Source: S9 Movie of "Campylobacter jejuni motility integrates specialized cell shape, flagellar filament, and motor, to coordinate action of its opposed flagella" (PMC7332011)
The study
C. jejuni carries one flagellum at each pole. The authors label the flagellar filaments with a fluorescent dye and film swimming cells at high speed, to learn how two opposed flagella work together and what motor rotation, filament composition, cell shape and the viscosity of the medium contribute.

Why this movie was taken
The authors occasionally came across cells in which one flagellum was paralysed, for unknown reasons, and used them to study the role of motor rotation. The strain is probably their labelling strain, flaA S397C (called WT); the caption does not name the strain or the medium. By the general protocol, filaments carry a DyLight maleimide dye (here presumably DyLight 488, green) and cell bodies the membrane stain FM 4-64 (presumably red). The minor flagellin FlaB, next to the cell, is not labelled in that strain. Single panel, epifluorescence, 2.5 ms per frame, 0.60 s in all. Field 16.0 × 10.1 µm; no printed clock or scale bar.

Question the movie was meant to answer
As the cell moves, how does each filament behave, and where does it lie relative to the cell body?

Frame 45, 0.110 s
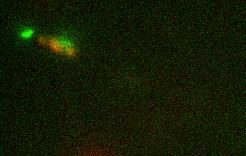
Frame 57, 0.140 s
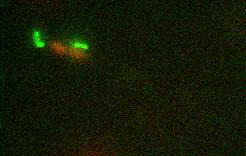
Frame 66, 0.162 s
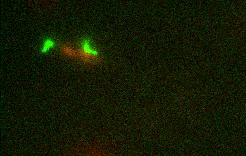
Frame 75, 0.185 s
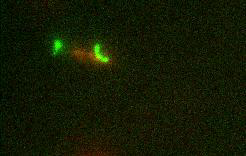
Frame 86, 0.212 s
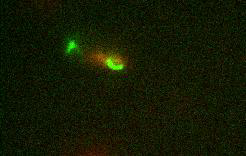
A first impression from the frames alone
The cell's heading swings slowly in step with the paralysed filament, turning toward the flank the filament occupies. The notes treat the swim as straight, but the path is wavy. Judged by eye from the sheets, the body's tilt falls from about 25° near 0.10 s to about 11° at 0.185 s while the leading filament lies on one flank. It rises to about 33-37° by 0.36-0.375 s, mostly while the filament lies on the opposite flank (0.21-0.31 s). It falls again to about 25° by 0.445-0.463 s after the filament returns to the first flank. The path direction follows the same order: about 24°, then 10°, 37° and 25°. In each of these three phases the cell turns toward the filament's side. Extra drag on one side of the leading end would do this, so the dead flagellum may act as a slowly rotating rudder and give the cell a helical track. A normal rotating wrap would average out such a side force, so wrapping might also keep the swim straight.

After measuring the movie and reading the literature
Swim direction sways with the dead flagellum's side
In the one Campylobacter cell filmed with a dead front flagellum, the swimming direction swayed over about one and a half cycles, mostly turning toward the side where that flagellum lay, but a cell with no visible front flagellum swayed as strongly, so the cause is untested.

The claim needs more than this movie can give: a second paralysed cell, 3D tracking and a comparison across filament lengths. None is available, and the control that could be run is mixed.

Campylobacter jejuni swims with one flagellum at each pole. In S9 the leading flagellum is said to be paralysed. It passes from the upper flank across the visible face to the lower flank, out of sight, and back, as if carried by the slow roll of the body.

The first reader saw the heading sway with this motion. The sway is real in this one cell. Tilt goes 22°, 14°, 34°, 28° and path direction ranges over 31°. Tilt and filament side have frequencies of 3.4 and 3.6 Hz, and turn rate is within about 18° of in phase with side. In the 3 clear epochs the cell turns toward the filament: upward at 96 deg/s, downward at 160, upward at 80. The rear filament, in the other channel, shows the same wave more weakly, r = 0.50.

Several measurements go against a tidy rule. In frames 20-40 the turn has the wrong sign. In frames 66-82 the axis hardly turns although the filament is on the upper flank. Signs agree in only 75% of frames. With 1.5 cycles, chance tests give p = 0.01 to 0.07, and if heading and filament merely share the roll period, one random phase in five would match as well. Focus shows no clean depth oscillation.

The cause is untested. Anything asymmetric and fixed to a rolling body turns it once per roll, be it body shape, thrust line or dead filament. Two one-flagellum cells in S4, tracked for 0.40-0.44 s, show little slow wave. The S4 wild-type and S7 tracks are shorter than or about one S9 period, so they cannot rule it out. In S8, one ΔcheY cell with a trailing flagellum and no visible leading filament sways by about 16° at 7.4 Hz; a dim or short leading filament cannot be excluded. Of 7 automatic tracks, 5 were as wavy as S9, though most are unchecked. So a strong sway does not need a visible dead flagellum.

The source paper's passages use S9 only to say paralysed flagella do not wrap (replies); Figures 1 and 2 do not show it. Helical paths from body-fixed asymmetry are known (PMC5308837; PMC7010408). What is left as new is one cell's heading compared with the roll position of its dead flagellum.

Verdict: the observation holds in 1 of 1 paralysed cells; roll-locked swimming of an asymmetric body is likely (0.7); the rudder is possible, about 0.2-0.25; that wrapping keeps the swim straight is untested.

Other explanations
1) Rudder: drag on the dead filament is the asymmetry (a sub-case of the best explanation). For: sign and near-zero lag; 2 long S4 one-flagellum tracks lack the wave. Against: 1 S8 cell sways about 16° with no visible leading filament; frames 20-40; no dose test. About 0.25.
2) Asymmetry of body shape or rear thrust, filament only a roll marker (the other sub-case). For: the S8 cell. Against: the rear filament's mean offset (+0.2 to -2.3 px) shows no clear swing with roll, so a tilted rear flagellum is not seen; body bend was not measured. About 0.45.
3) Drift, rotational diffusion or surface effects matching by chance over 1.5 cycles. For: p 0.01-0.21 by test; frames 20-40; many wavy tracks in other movies. About 0.25.
4) Bias from green light in red or from focus. Against: the green rear-filament path shows the same wave (r = 0.50). Below 0.05.
5) 'Rotating wrap keeps the swim straight': untested. The only long wrapped track (S4 fliI wrapped, 0.40 s) has little slow wave but so does the unwrapped one-flagellum cell; one cell each.

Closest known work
Nearest, opened in passages: PMC5308837, trypanosomes: asymmetric drag bends the path into a circle and rotation turns it into a helix; rotation restores directionality. Same principle; different organism and source of asymmetry.
PMC7010408 (opened in passages): magnetotactic cocci; asymmetry between two bundles gives an off-axis torque and a helical path, tracked in 3D and simulated. Both bundles active, on one pole.
PMC6158295 (opened in passages): Helicobacter suis with a resting lagging bundle, 0.17 s, body angle roughly constant and no marked body rotation. Resting bundle trails rather than leads.
PMC3909247 (opened in passages): rare helical tracks in Pseudomonas in 3D; no flagellar position.
PMC11809349 (search abstract only): sperm rotation straightens asymmetric swimming.
Left as new: one cell's heading compared with the roll position of its paralysed leading flagellum. Not found in PMC title/abstract searches.

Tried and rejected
Bleed-through or focus bias. Rear flagellum tilt swinging with roll (not seen). Depth oscillation from red amplitude: not clean, so no 3D helix shown. Automated tracks of S2, S8 and S10: 7 tracks kept, 5 of 7 with detrended SD at or above S9's 7.1° and 3 of 7 with fitted amplitude of 10° or more. Most are unchecked and may include collisions, but taken at face value they count against the sway being special to S9. Only one (S8, frames 343-477) was checked by eye. S10 manual tracks: one jumped between cells, dropped; the others were drifting or noisy.

